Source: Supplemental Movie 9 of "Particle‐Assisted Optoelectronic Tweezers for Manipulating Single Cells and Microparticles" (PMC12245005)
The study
The authors move single cells and microspheres inside a microfluidic chip with optoelectronic tweezers (OET). Light projected onto a photoconductive silicon layer makes the lit area more conductive, so an applied AC voltage produces a local non-uniform electric field. Depending on their electrical properties and the AC frequency, objects are pushed away from or drawn to the light. The authors compare direct manipulation by light with indirect manipulation through an intermediary metal-coated microsphere.

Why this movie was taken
It shows the direct method, with the light spot itself used on human 293T cells. The opening title card gives the AC signal as 10 Vpp at 50 kHz. For the cell experiments, cells were suspended in a low-conductivity sucrose/glucose buffer and the chip was held at 37 °C. Single greyscale microscope view; no fluorescent marker is mentioned. The saturated white patch is the projected light spot. The label "x10" is not explained (it could be playback speed or the 10× objective). No clock or scale bar is visible in the frames supplied; frame interval not stated.

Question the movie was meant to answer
How do 293T cells respond, in position and appearance, when manipulated directly with the light spot under these electrical conditions?

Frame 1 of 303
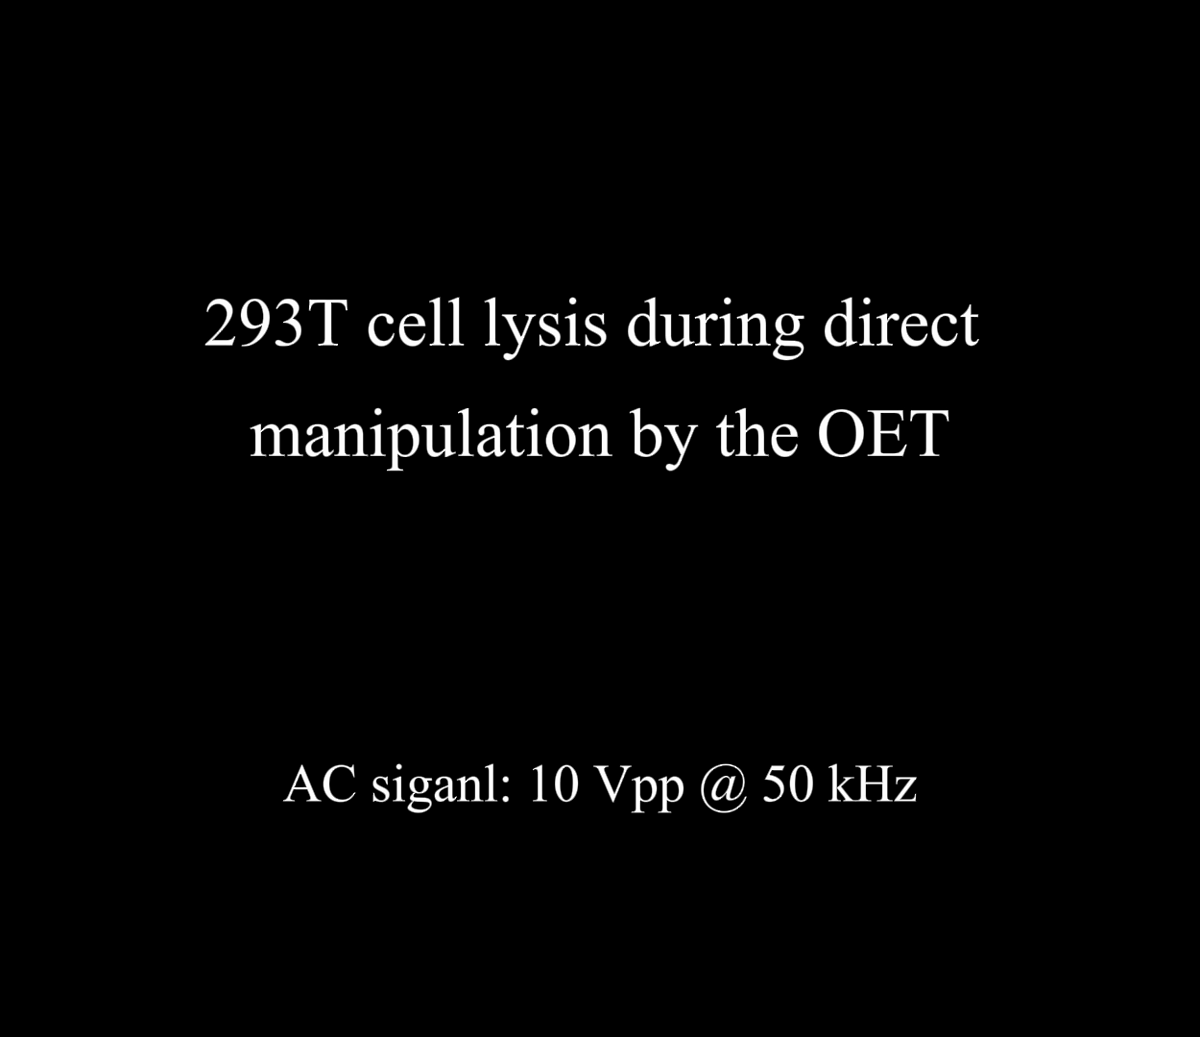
The system is a suspension of human 293T cells, an embryonic-kidney-derived line that normally adheres and spreads but rounds up when detached. Each cell is a conductive, ion-rich cytoplasm wrapped in a thin lipid bilayer that insulates and stores charge like a capacitor. The sucrose/glucose buffer supplies osmotic support with few ions, so the cell and its surroundings polarise differently in an AC field. Where light makes the silicon conductive, the field becomes strong and uneven, and the polarised cell is pushed or pulled by dielectrophoresis.

The same field also loads the membrane. At 50 kHz in a poorly conducting buffer, the bilayer probably still has time to charge appreciably in each half-cycle, so much of the local voltage can fall across it. In other work, induced transmembrane voltages of roughly 0.2–1 V open pores; if these do not reseal, ion gradients collapse, water enters, contents leak and the cell dies. The experiment therefore probes whether the light that moves a cell also breaks it.

No cell is visible yet: this is the title card, giving 10 Vpp at 50 kHz. It announces "cell lysis", which is the authors' conclusion; the cells' starting condition remains to be seen.

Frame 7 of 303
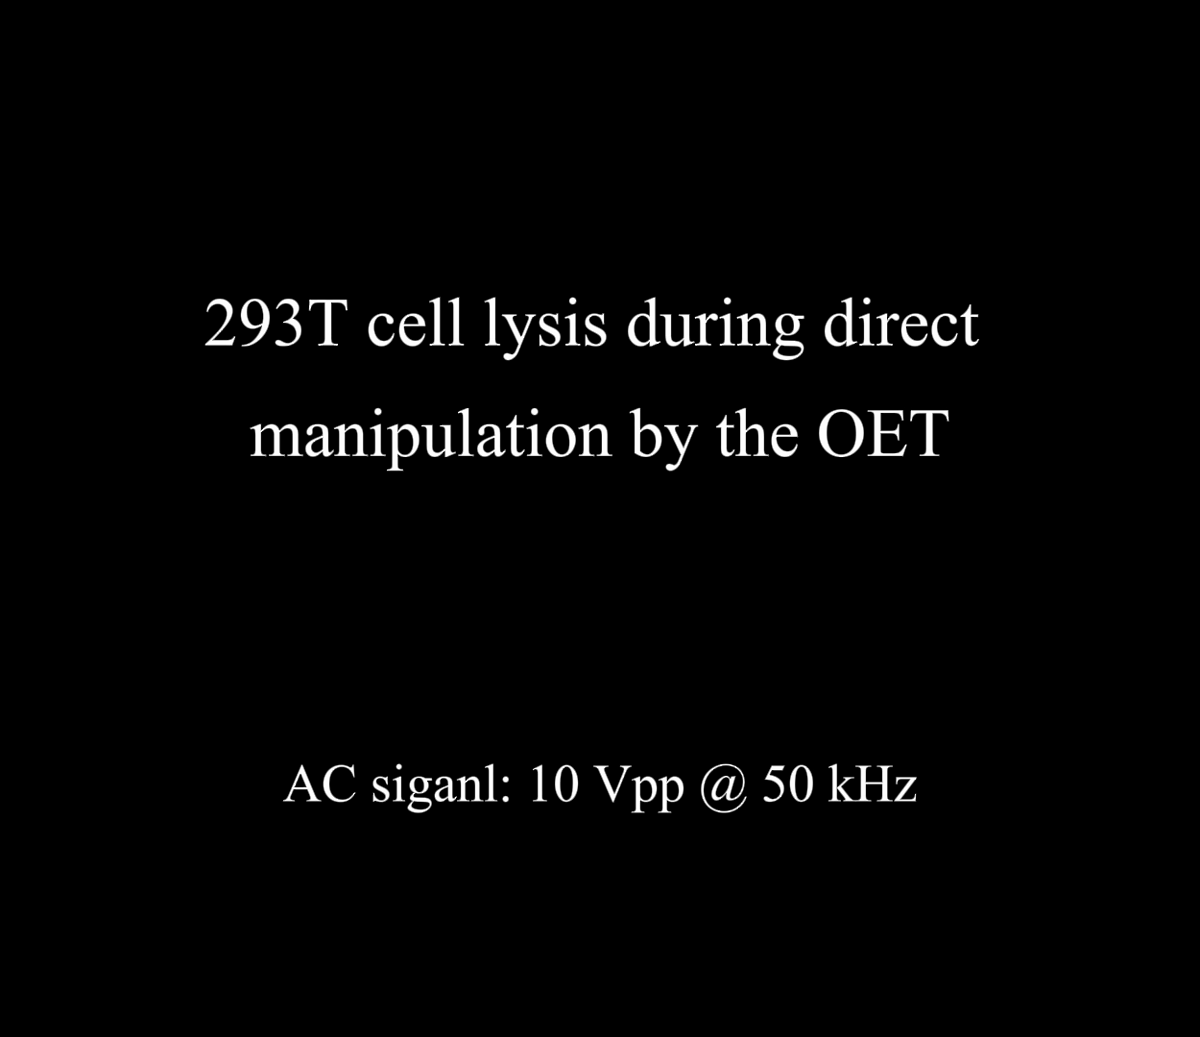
The 293T cells have still not come into view: the title card is unchanged, so this interval says nothing about their position, shape or membrane integrity, and no part of their response to the field has been missed.

When the cells do appear, two readouts will matter. Movement relative to the light spot will report how they polarise against the buffer. A loss of the sharp, refractile outline that an intact rounded cell normally shows, or swelling and fading of its contents, would suggest that the membrane has failed. Without a viability dye, such a change in contrast would support lysis but not prove it, since a cell drifting out of focus can also fade. Cells far from the light would be the natural comparison, because they share the buffer and temperature but should feel a much weaker field.

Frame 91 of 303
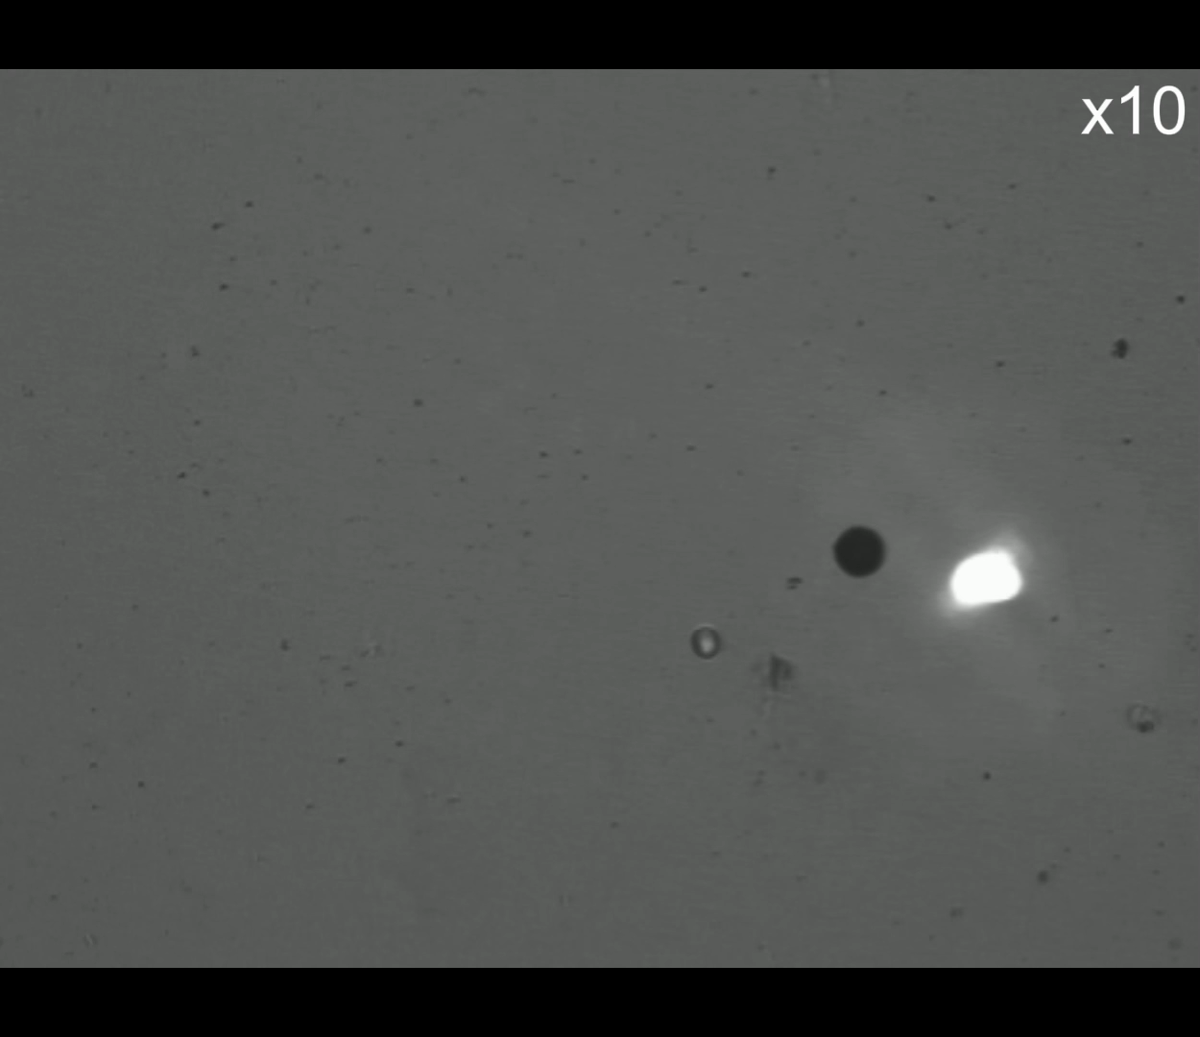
A rounded 293T cell is now in view and probably still holds its membrane barrier. Its sharp dark rim and bright centre, left of the light and beside a dark smudge, show that its contents still bend light differently from the sugar buffer. Detached cells round up because cortical actomyosin tension is no longer opposed by adhesion. An intact bilayer excludes sucrose and retains proteins and ions, preserving both this optical contrast and the conductive interior that polarises.

The cell sits roughly eight of its own diameters from the light's edge, so its membrane probably feels little of the concentrated field. This is a useful "before" state, although no movement can be judged yet.

The larger opaque sphere is probably a metal-coated microsphere. A mottled, cell-sized object on the other side of the light lacks the clear refractile centre; it may be a damaged cell or debris, but its history is unseen, so it is not evidence of field-induced lysis.

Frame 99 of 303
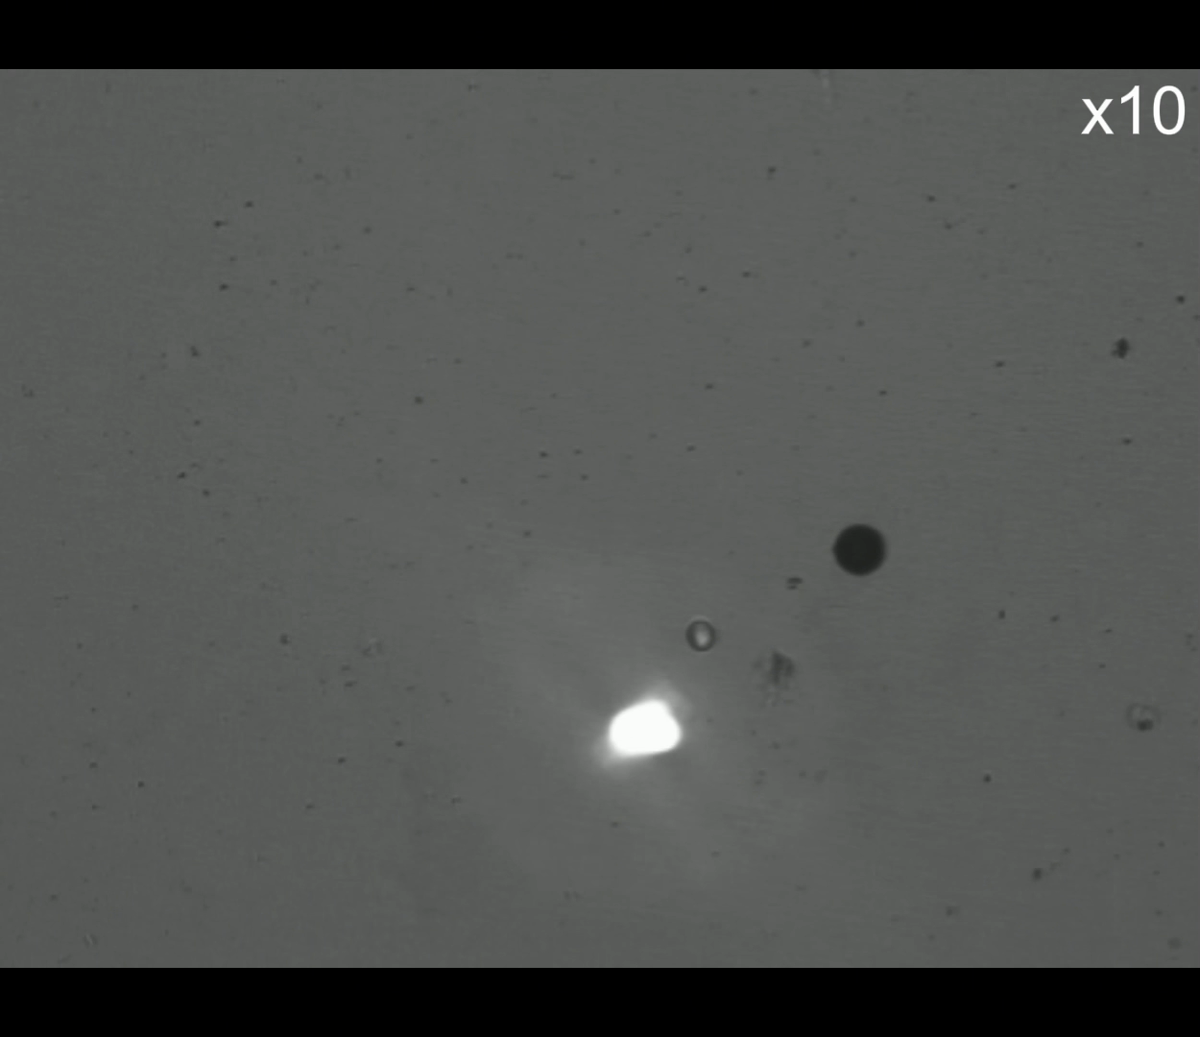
The 293T cell is moving slowly, and background drift and a weak response to the light are both possible. It shifts by about a quarter of its own diameter, but not along one line: it first edges sideways, away from the light, then turns roughly at right angles as the light swings around below it. A few loose specks far from the light, and two beside the cell, slide by a similar amount, mostly along that second direction, while most other specks, the dark microsphere and the smudge hardly move. A weak flow could therefore explain much of the motion, but the turn hints that the light already matters, perhaps through long-range flow, since dielectrophoresis should be weak this far away. The motion does show that the cell is not firmly stuck to the chip, so a field force could move it.

Its dark rim and refractile centre persist, so the membrane is probably still intact. The light's edge is now about two cell diameters away. Because dielectrophoretic force falls steeply with distance, the cell probably still lies outside the strongest gradient, but the local field, and the voltage across its bilayer, should rise if the light comes closer.

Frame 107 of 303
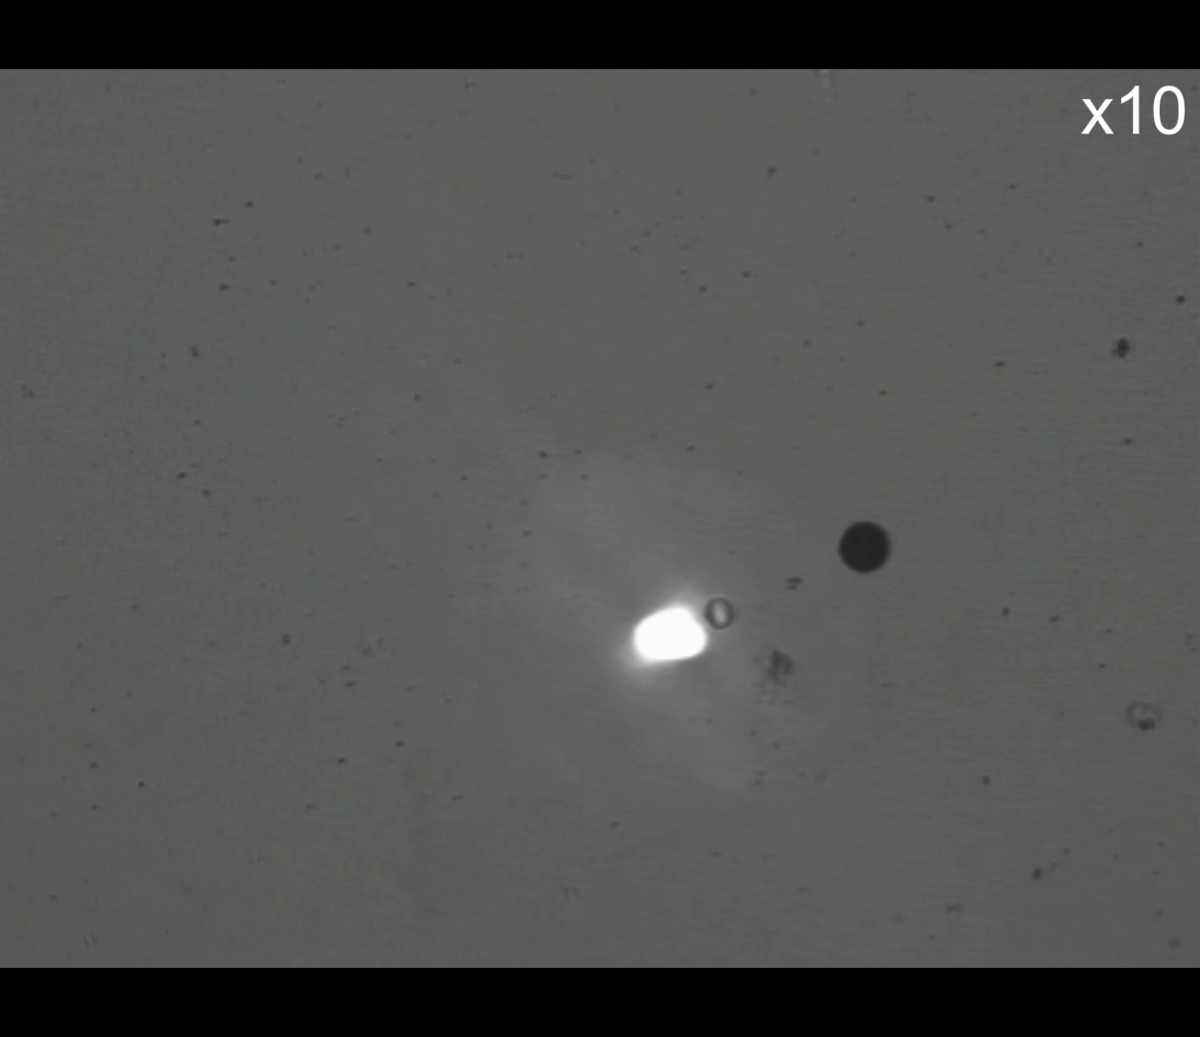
The 293T cell now appears to be pushed by the light-induced field, not merely carried by the buffer. It moves almost one cell diameter away from the approaching spot, far more than most surrounding specks, with its sideways steps growing as the gap closes. This fits negative dielectrophoresis: the cell polarises less than the buffer and is driven toward weaker field. An intact bilayer, still blocking much of the current at 50 kHz, could explain this, but so could a leaky cell that has lost its ions, so repulsion alone does not prove viability. Locally driven flow could also contribute.

The light advances faster than the cell retreats, probably because viscous drag limits its speed, and ends almost touching the cell. The membrane should therefore be near its greatest electrical load so far. The dark rim and refractile centre persist without clear swelling or fading, so there is no visible lysis yet; the centre's narrower look could be rotation, focus or glare.

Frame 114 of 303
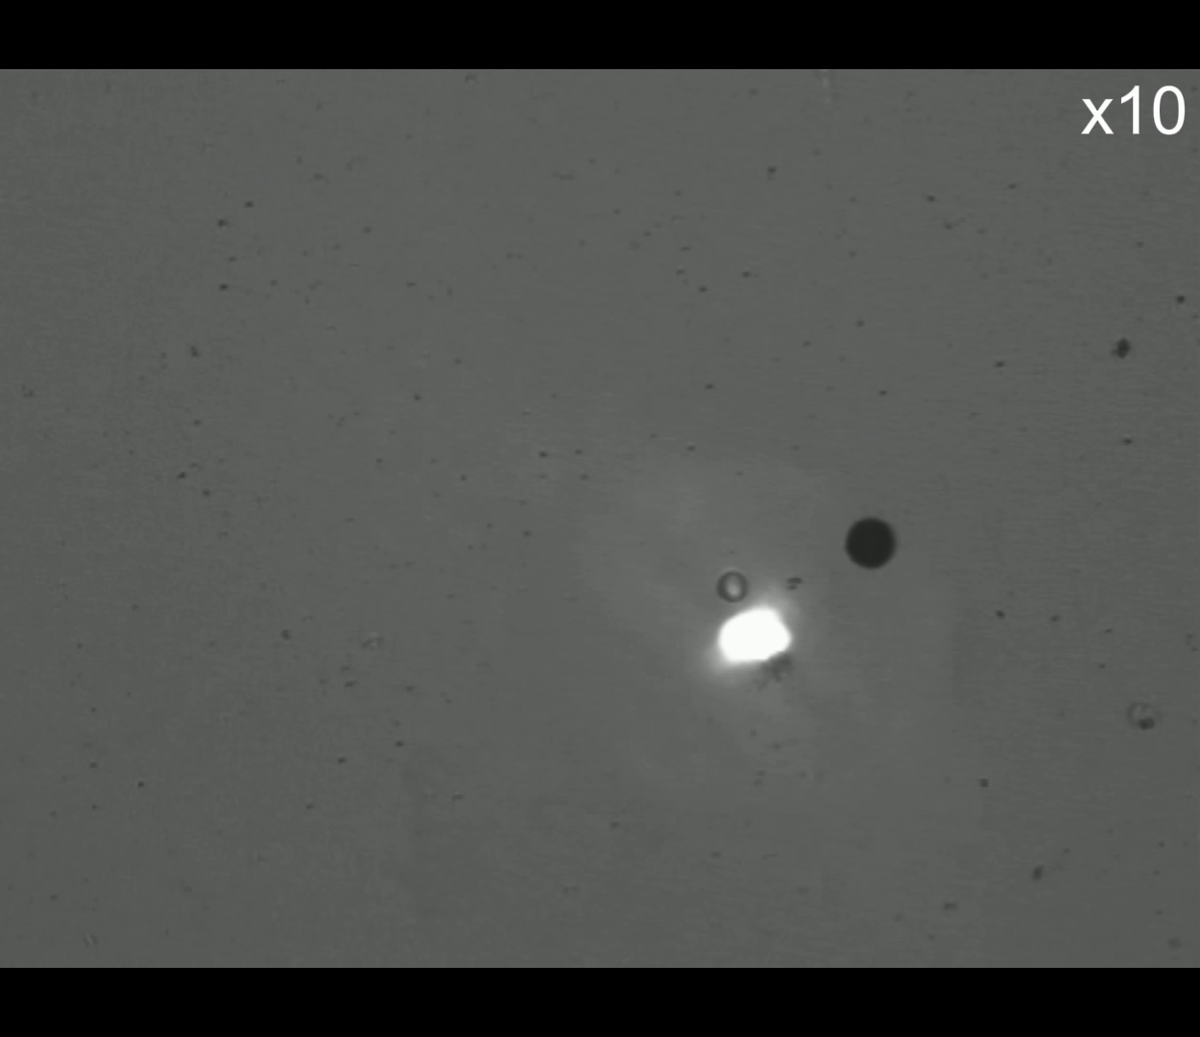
The 293T cell keeps being pushed from the light, and its changing direction strengthens the case for field-driven repulsion over steady drift. It first moves sideways ahead of the spot. As the light swings beneath it and passes to the other side, the sideways motion stops and the cell travels mainly perpendicular to its first course, about one cell diameter in all. A uniform background flow would not turn with the light, whereas negative dielectrophoresis would, though light-driven local flow could still add to it. The large microsphere shifts slightly away. The dark smudge barely moves even as the light reaches it, so it is either held by the surface or only weakly acted on.

The cell ends beside the light again, after a brief wider gap. Its membrane has probably been loaded repeatedly, yet the rim and bright centre persist without swelling or fading. Any pores formed so far have not visibly emptied the cell, but silent leakage cannot be excluded.

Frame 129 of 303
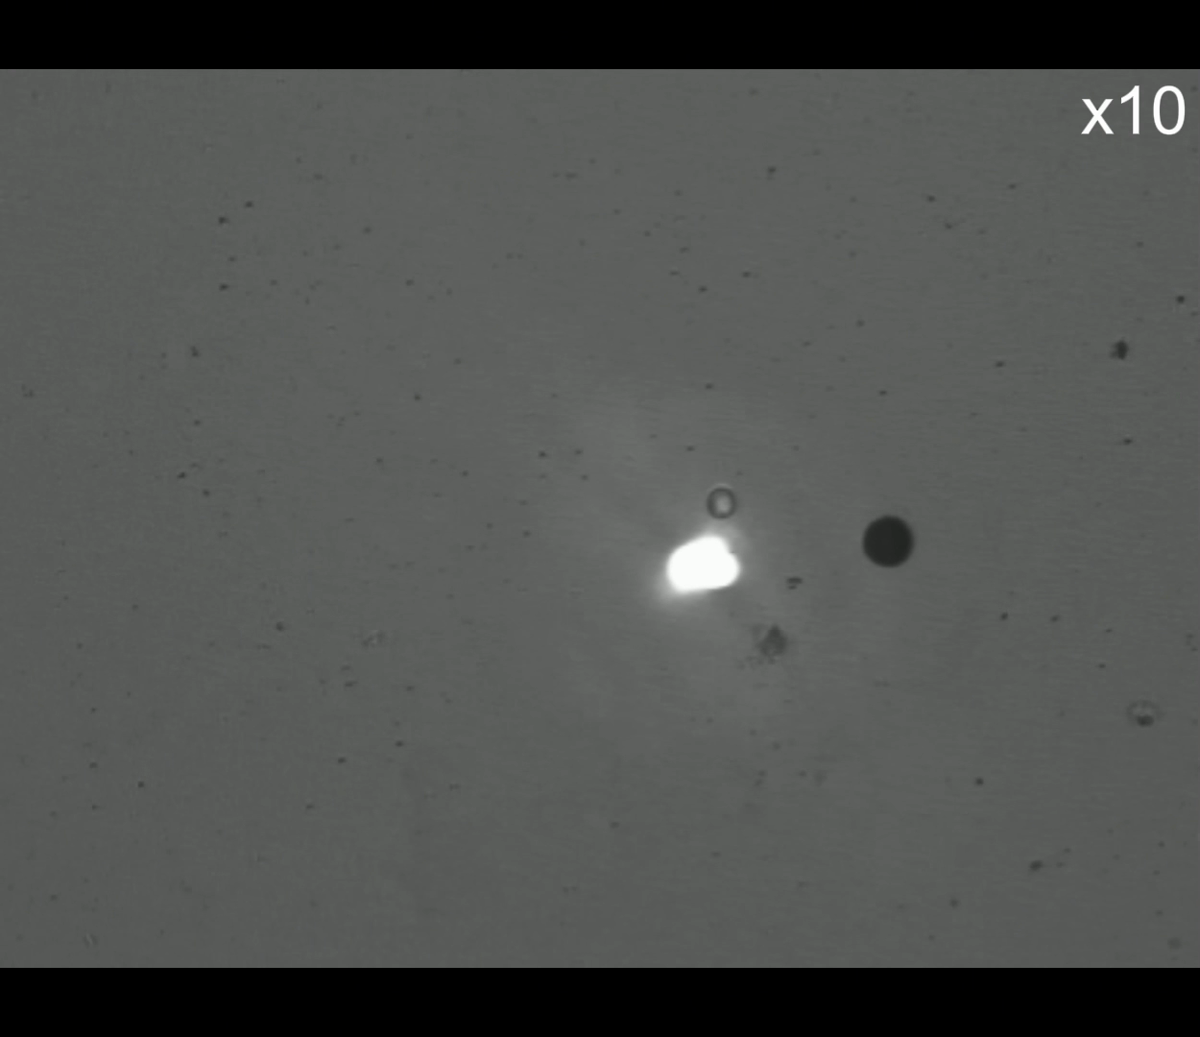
The 293T cell keeps fleeing the light, now along a curved path of about two and a half to three cell diameters, and its heading follows the light. It veers one way while the spot lies on its opposite flank, moves straight when the spot is directly behind, then veers back once the spot crosses to the other flank. It slows as the gap widens and speeds up again when the light closes in. That is expected of a steep, short-range repulsion on a cell dominated by viscous drag, where speed tracks force almost instantly. This strengthens the case for negative dielectrophoresis, though local light-driven flow could still contribute. The microsphere also edges away. The smudge does the reverse: it creeps by about half a cell diameter toward where the light has gone, so it is not fixed to the surface and not everything here is repelled.

The dark rim and refractile centre persist without clear swelling or fading. The membrane has probably endured sustained loading near the light without gross failure; any pores may be small or resealing, but leakage remains untested.

